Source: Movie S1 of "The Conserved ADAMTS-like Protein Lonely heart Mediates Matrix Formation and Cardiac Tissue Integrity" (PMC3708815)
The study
The authors study the genes lonely heart (loh, encoding an ADAMTS-like protein) and pericardin (prc, encoding a collagen) in Drosophila melanogaster, and test what they do in the heart, including its structure and its beating.

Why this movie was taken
It is the wild-type recording in a set of three heart-beat movies; the other two show loh and prc mutant larvae. A third-instar larva was semi-dissected, left to equilibrate for 20 min and filmed on an upright microscope with a 10× air objective (n.a. 0.30). The image is a single greyscale panel; no fluorescent marker is mentioned for this recording. Anterior is to the left. Pictures were recorded at 80 frames per second; the file contains many repeated frames, so the real time per file frame is uncertain. No clock, scale bar or structure labels are visible in the frames supplied. The exact wild-type strain is not stated for this movie.

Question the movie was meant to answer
How does the heart of a wild-type larva move, in which directions, and with what pattern over time?

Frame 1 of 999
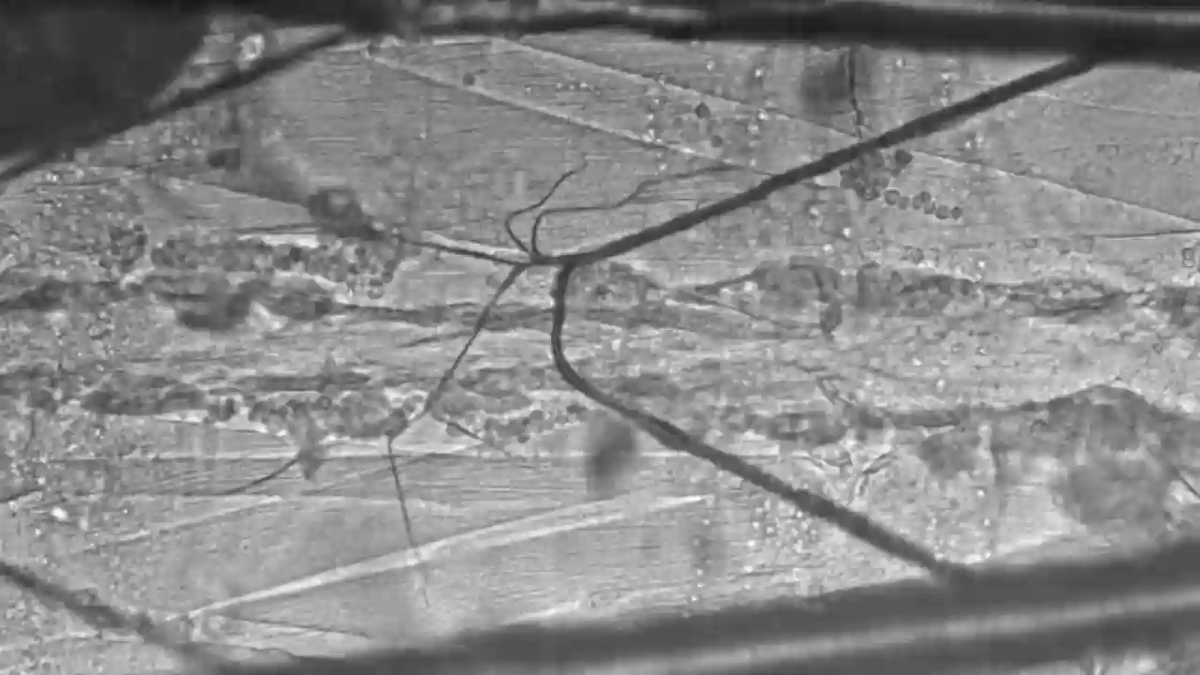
The larval heart, or dorsal vessel, is a muscular tube that pumps hemolymph through an open circulation. Paired contractile cardiomyocytes enclose its lumen, and pericardial nephrocytes lie along its sides. In other work, larval beats are myogenic and usually travel from posterior to anterior: hemolymph enters through valved ostia in diastole and is driven toward the head in systole. The tube has to spring open again after each contraction, which depends on alary muscles and a matrix suspending it from its surroundings. Pericardin, a collagen, is part of that matrix, and the ADAMTS-like protein Loh is being tested alongside it, so this wild-type heart sets the reference for wall movement, direction and rhythm.

Here the vessel runs along the midline, probably as the pale lane between two darker, roughly parallel cell bands, which suggests an open lumen. Clusters of small round cells beside it could be hemocytes or fat cells; the larger masses are probably pericardial cells. Gas-filled tracheae, strongly contrasted without label, branch from the lateral trunks and cross the heart, so they may be tugged when it beats. Striated body-wall muscle lies alongside. One frame cannot show whether the heart is in systole or diastole.

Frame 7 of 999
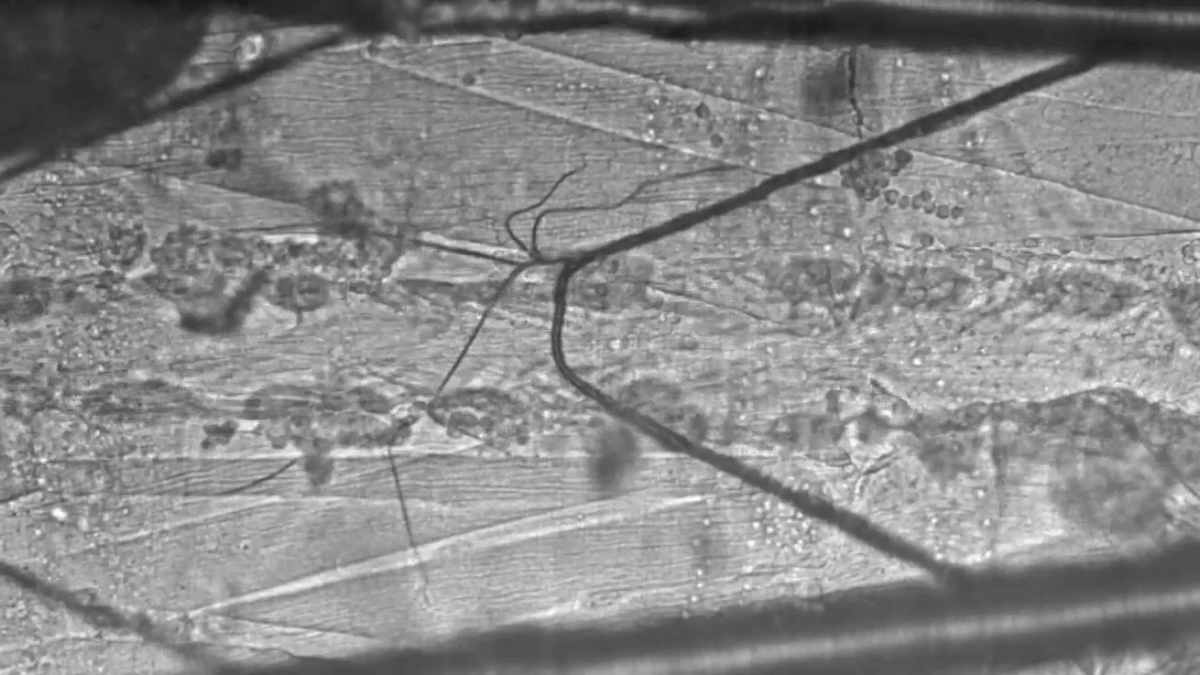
The heart is relaxing and refilling. The walls that ran close to the midline as sharp, dark, taut bands move outward on both sides, widening the pale lane between them, so the first frame, whose phase was left open, now looks like systole or early relaxation. The pericardial cells move outward with the walls, and some look rounder and less stretched, as expected if they are tethered to the tube. The body-wall muscle and large tracheae barely move, so this is the heart's own movement.

Toward the posterior, the wall beside the tracheal fork nears its relaxed position slightly before the more anterior stretch does. Relaxation could be travelling forward, but the anterior stretch also has farther to move and may simply take longer to arrive, so one interval cannot establish a wave. Once calcium falls in the cardiomyocytes, stretched alary muscles and the pericardial matrix probably pull the tube open. The walls then hold still, but repeated file frames could explain that pause, so its duration cannot be read.

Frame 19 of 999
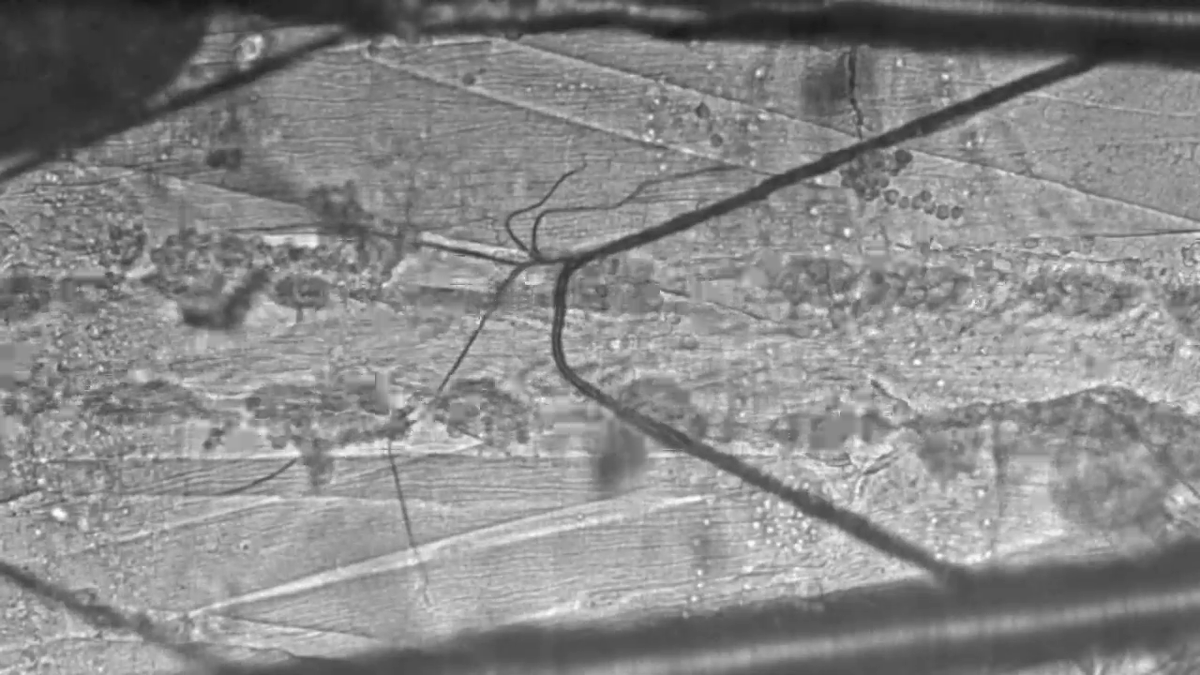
The heart stays open in its relaxed state for most of this interval, then starts to move again, probably at the onset of the next systole. Walls, pericardial cells and tracheae hold their positions until a single step at the end, when the pericardial cells next to the thin tracheal branch shift slightly toward the midline and posteriorly, and the inner end of that branch is displaced with them. The body-wall striations and large tracheae stay put, so a whole-body twitch is unlikely.

The lumen has not clearly narrowed to the width seen at the start, so this is at most the first small shortening of the cardiomyocytes; late settling after relaxation remains possible. If it is systole, rising calcium in the cardiomyocytes would be drawing the walls inward, with the matrix carrying the attached nephrocytes along. Compression blocks blur the moving tissue, so neither the size nor the direction of a wave can be read, and repeated file frames may account for the pause and abrupt step.

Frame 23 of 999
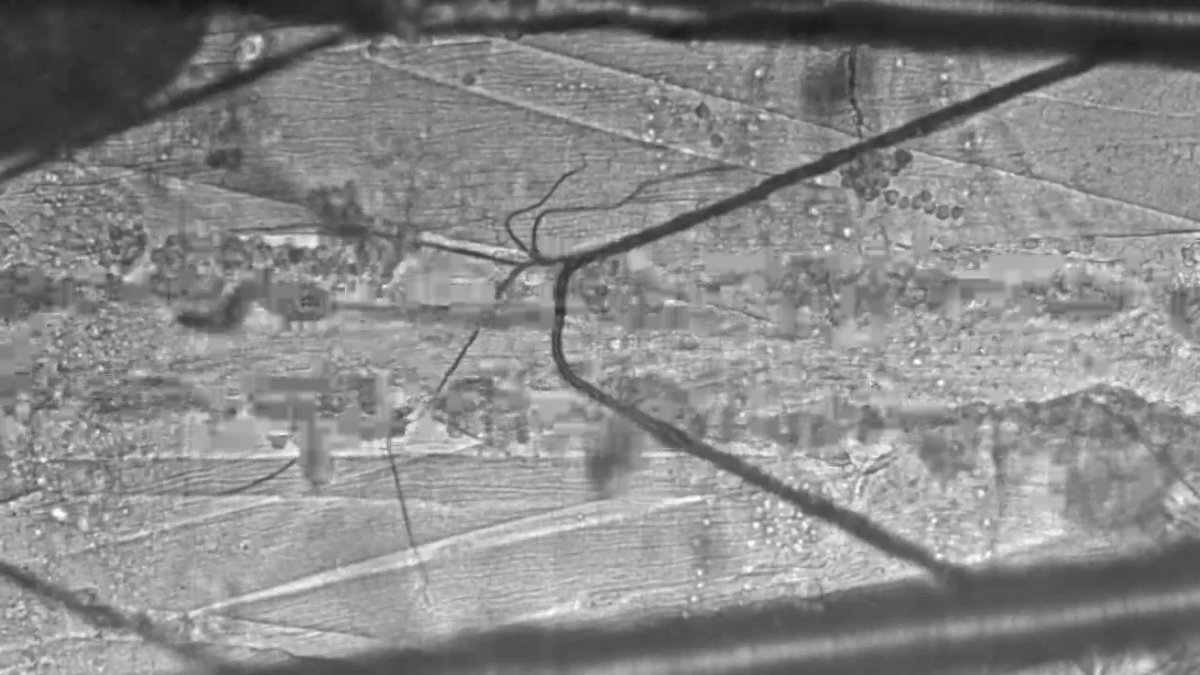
The heart is probably entering systole, which favours contraction over late settling for the small shift in the previous note. Along the anterior and middle stretch, a straight, dark band now lies closer to the midline, across the thin tracheal branch, much like the taut walls seen at the start. Dark material on the opposite side also shifts inward, so both walls seem to draw together and narrow the lumen. The large crossing trachea and body-wall striations hold still, placing the force in the heart.

Circumferential myofibrils in the cardiomyocytes are probably shortening as calcium rises, loading the alary muscles and pericardial matrix that will later reopen the tube. Most of the anterior change comes in one early step and then holds, while the posterior wall alters a little more afterwards. That order does not establish a front-to-back wave, because compression blocks replace much of the moving tissue. They also make the thin trachea look broken and prevent measurement of the lumen.

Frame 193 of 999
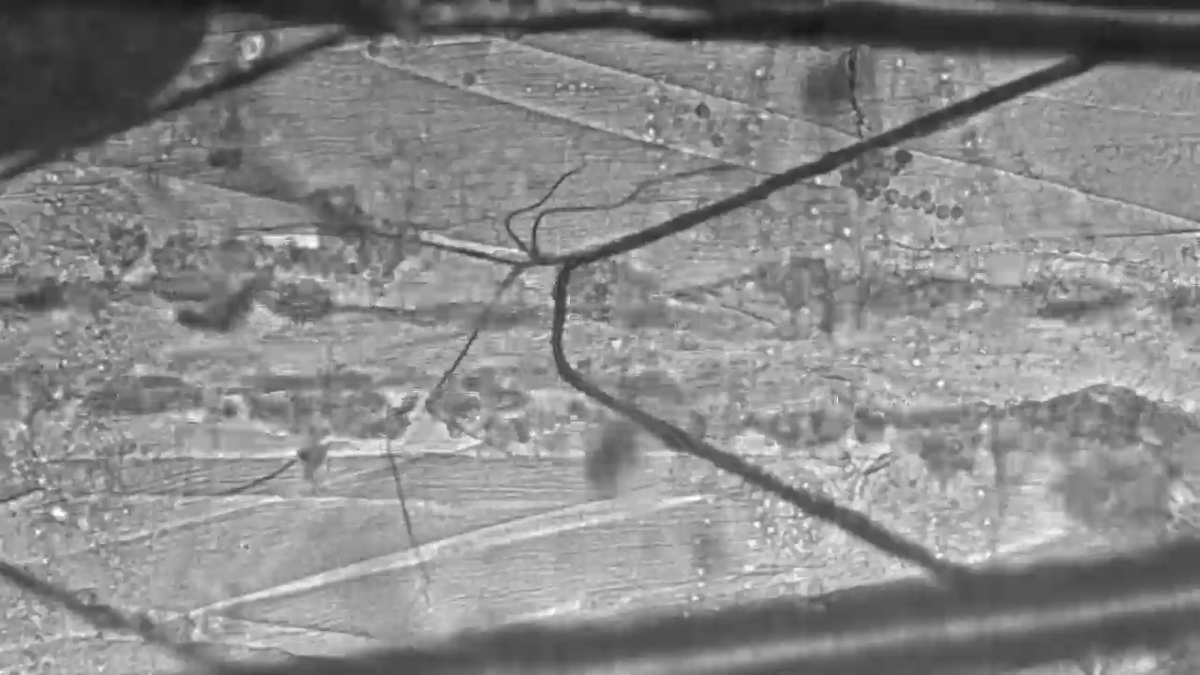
The wild-type heart is still beating through the same two states many cycles later, so frame 23 can now be read with confidence as systole. In the latest beat, the contracted walls lie inward as taut bands, spring outward abruptly, stay open for most of the cycle, then draw in again. The current frame catches that inward phase. The cycle takes about as many file frames as the first beat, suggesting a steady rhythm, although repeated frames prevent a rate from being given.

Alongside the anterior wall, a pericardial cell that is rounded in diastole tapers into the inward-drawn band in systole, then recovers its shape. This supports a mechanical link between nephrocyte and tube, probably through the pericardial matrix. Because the walls keep reopening to similar positions, the elastic suspension shows no obvious slackening. Body-wall muscle and the large tracheae remain still. The sampling does not resolve a travelling wave.

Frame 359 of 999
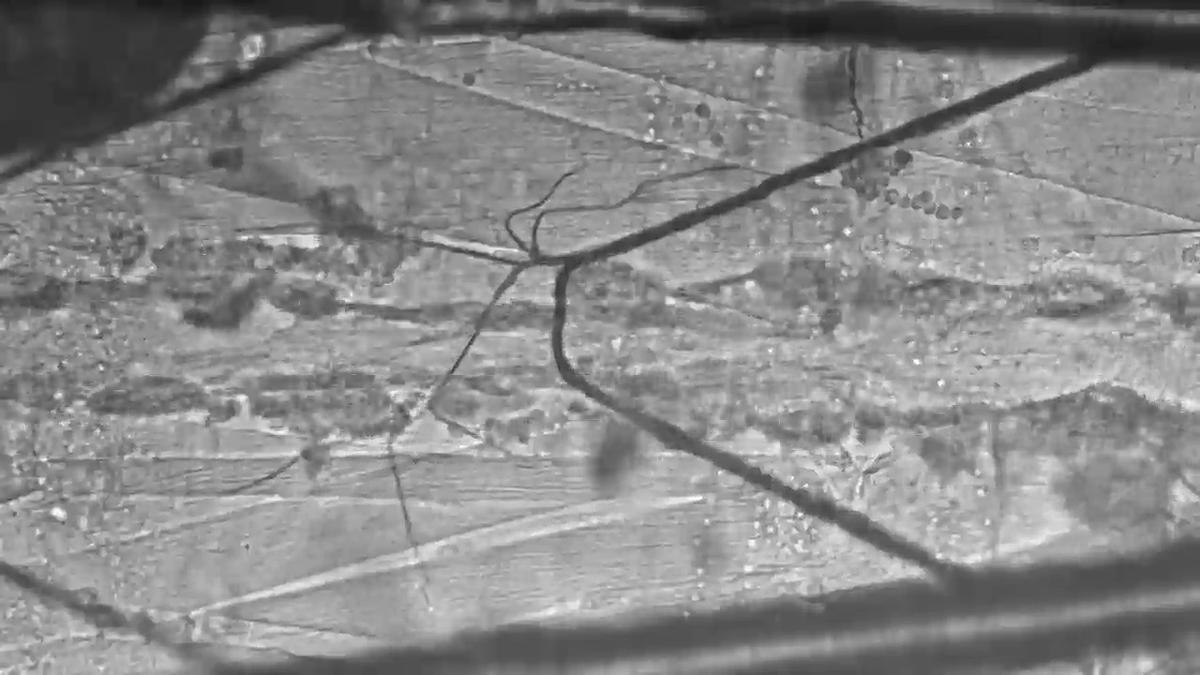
The wild-type heart keeps its rhythm and returns to nearly the same systolic state: the taut walls in the current frame lie close to where they lay at frame 193. This beat again spans about 21 file frames, and the walls stay mostly open for nearly three-quarters of it. Contraction is the faster stroke: the walls swing inward in clearly less time than they take to reopen, and reopening ends in a slow settling. That asymmetry fits brisk cardiomyocyte shortening followed by more gradual calcium clearance and elastic recoil, with the stretched alary muscles and pericardial matrix probably pulling the tube open.

In diastole, posterior pericardial cells look rounder, and fine oblique fibres appear beside the wall; in systole these cells flatten into the band and the fibres are lost from view. The fibres could be alary muscle or cardiomyocyte myofibrils. At this onset the anterior and posterior stretches of both walls make a small inward movement in the same step before the main narrowing, so no order of contraction shows at this sampling.

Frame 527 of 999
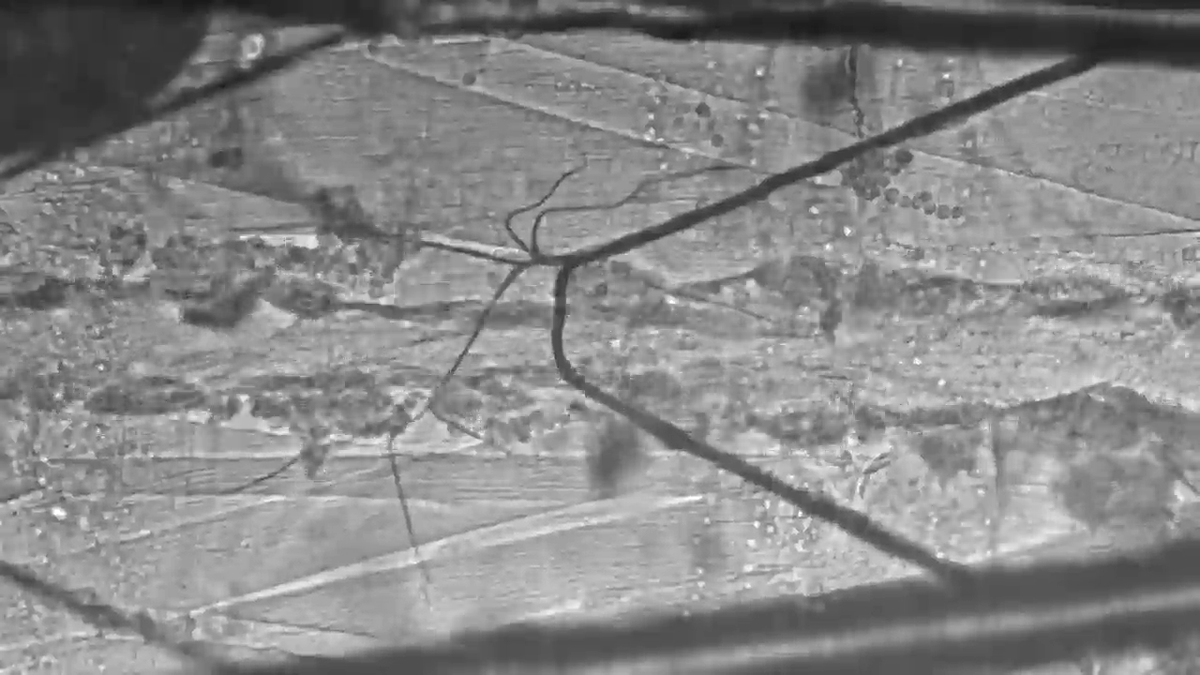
The wild-type heart is still cycling between the same two states, with no visible drift in rhythm or wall position. The contracted walls lie almost where they lay at frame 359, and this beat spans about as many file frames as the first, so neither the pacemaker nor the elastic suspension shows signs of tiring.

This beat adds to the question of order. As the heart reopens, posterior pericardial cells beside the tracheal-fork wall begin to round up while that wall is still a taut band farther forward. The opposite wall, however, reopens almost together along its length, and the anterior fork-side wall has farther to travel, so this lead need not be a wave. At the next onset, anterior and posterior regions of both walls begin to shift in the same step, before the main contraction pulls them in. The cardiomyocytes in this stretch therefore act nearly as one unit. Rapid electrical spread through coupled cells would explain that, and any wave, in either direction, crosses the field too quickly to be resolved here.

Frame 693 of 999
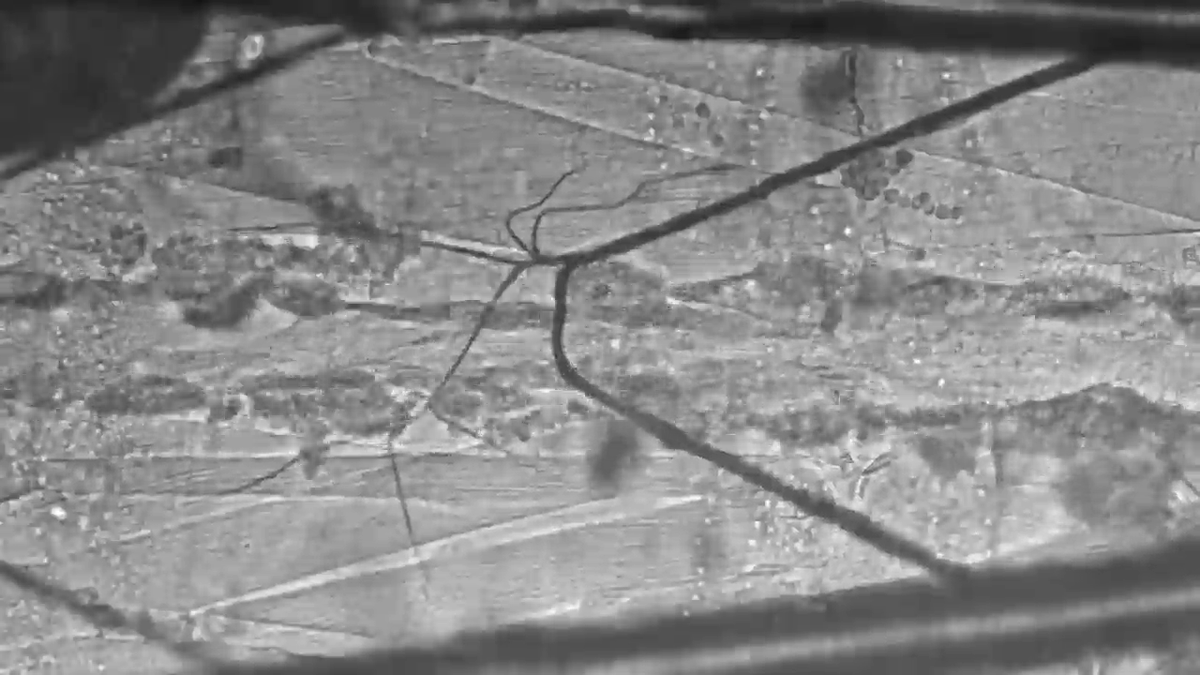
The wild-type heart keeps beating with its rhythm and stroke unchanged: it holds the same contracted state as at frame 527, and the latest beat again takes about as many file frames as the first. The repeated return to both wall positions suggests that pacemaking, shortening and elastic recoil stay well matched.

In this beat the posterior stretch of the fork-side wall has nearly opened, with rounded pericardial cells and oblique fibres in view, while its anterior stretch is still blurred partway outward and settles slightly later. The opposite wall shows no such lead, so this remains weak evidence for relaxation travelling toward the head; the longer anterior stroke or compression could produce it. The next systole again starts in anterior and posterior regions in the same step, a small shift followed by the main inward stroke.

The anterior pericardial cell again stretches toward the posterior as it moves inward, so the wall probably pulls its matrix lengthwise as well as across the tube.

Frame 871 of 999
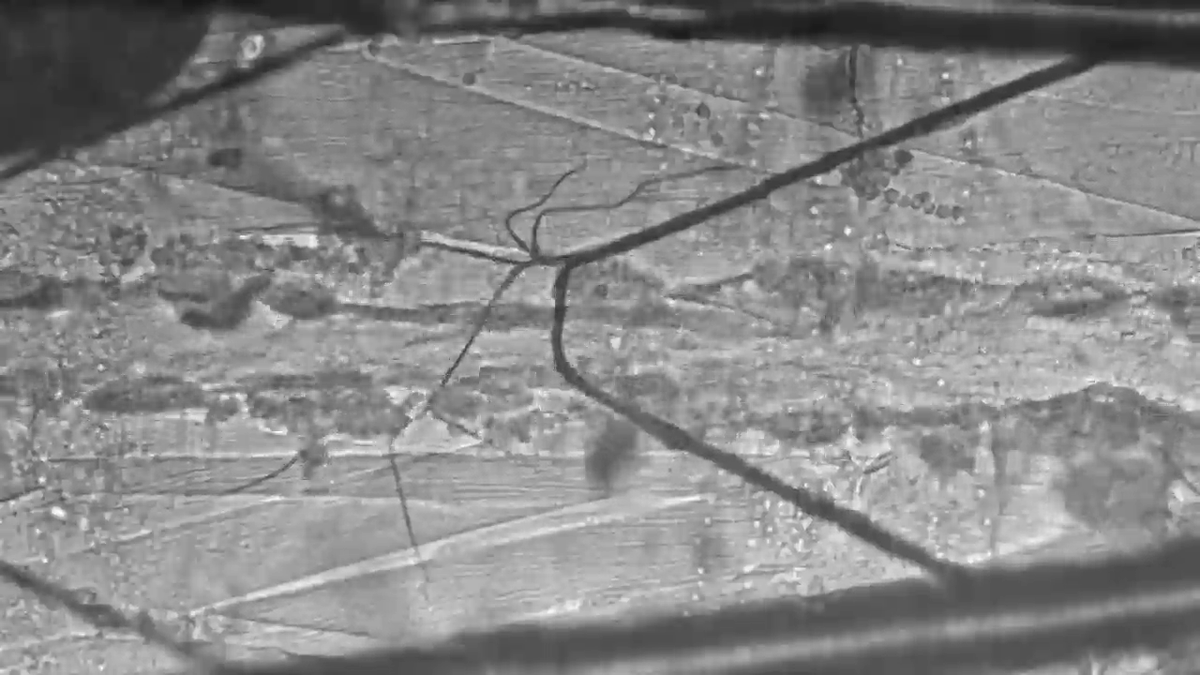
The wild-type heart has begun to beat in a shorter cycle while keeping its stroke. Its systolic walls return almost to where they lay at frame 693, but the cycle, steady near 21 file frames until about frame 795, shortens over the next few beats to about 18. The contracted and open phases both shrink by roughly the same proportion. The pacemaker may be firing faster, with contraction and recoil quickening alongside it, although a change in how the file repeats or drops frames would also compress every phase together. The walls still open fully between beats, so the suspension keeps up with the shorter filling time.

Contraction remains the quicker stroke, and reopening takes longer before the walls rest open for about half of the cycle. During reopening, posterior pericardial cells on the fork side look rounder while the anterior wall is still only partway outward, but the measured positions along either wall differ little, so this does not strengthen the case for relaxation travelling toward the head. At systole, the anterior and posterior walls both move inward within one step, as expected if the cardiomyocytes contract nearly together.

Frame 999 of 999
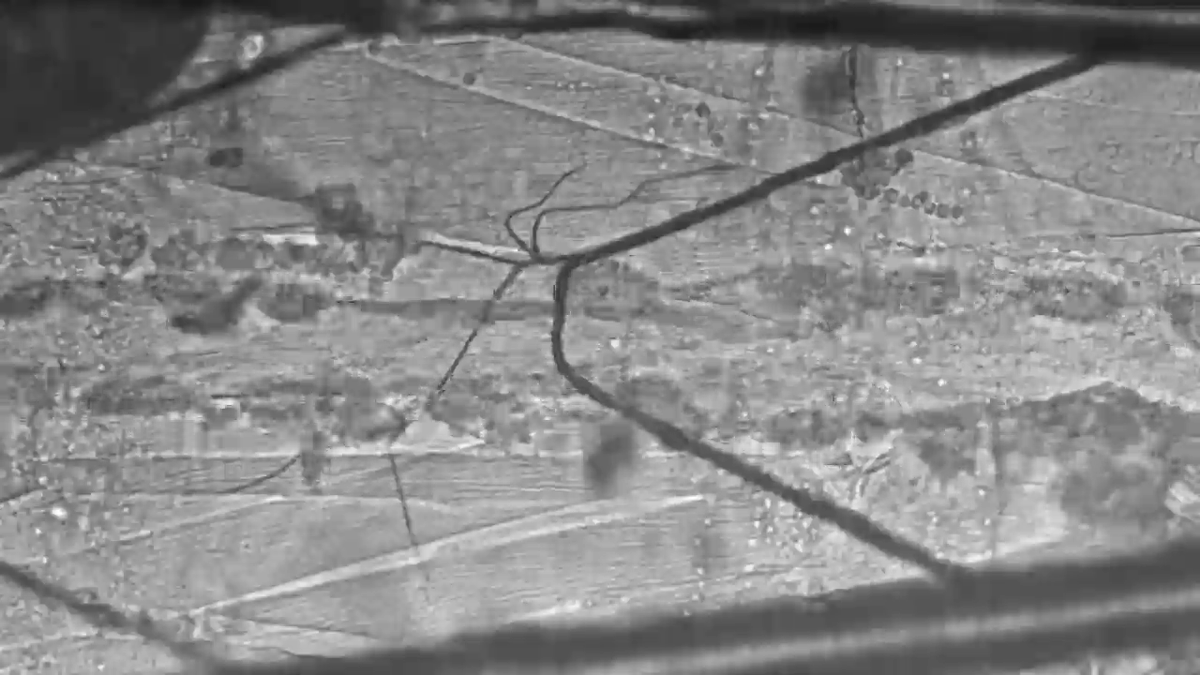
The wild-type heart ends the recording in systole, still beating in the shorter cycle: the last beat spans about 18 to 19 file frames, against about 21 for most of the movie, and the anterior wall is again a taut band close to its position at frame 871. The cardiomyocytes' pull and the recoil of the suspension therefore still balance at this pace, if the change is real and not a change in file timing.

Relaxation again looks slightly posterior-first on the fork-side wall, with pericardial cells rounding up before the anterior wall finishes moving outward, but the opposite wall reopens nearly together along its length. At the next onset, the fork-side anterior wall is somewhat farther inward than the posterior cells, which stay round with the oblique fibres visible; the opposite wall moves almost evenly. The moving tissue is heavily blocked by compression in these last frames, so this single difference is weak evidence for an anterior-first contraction. Posterior cells look less flattened than at frame 871, probably because of that blocking or because this stroke is already past its peak.

This heart shows repeated inward and outward strokes with some lengthwise pull, but no proven direction of contraction.

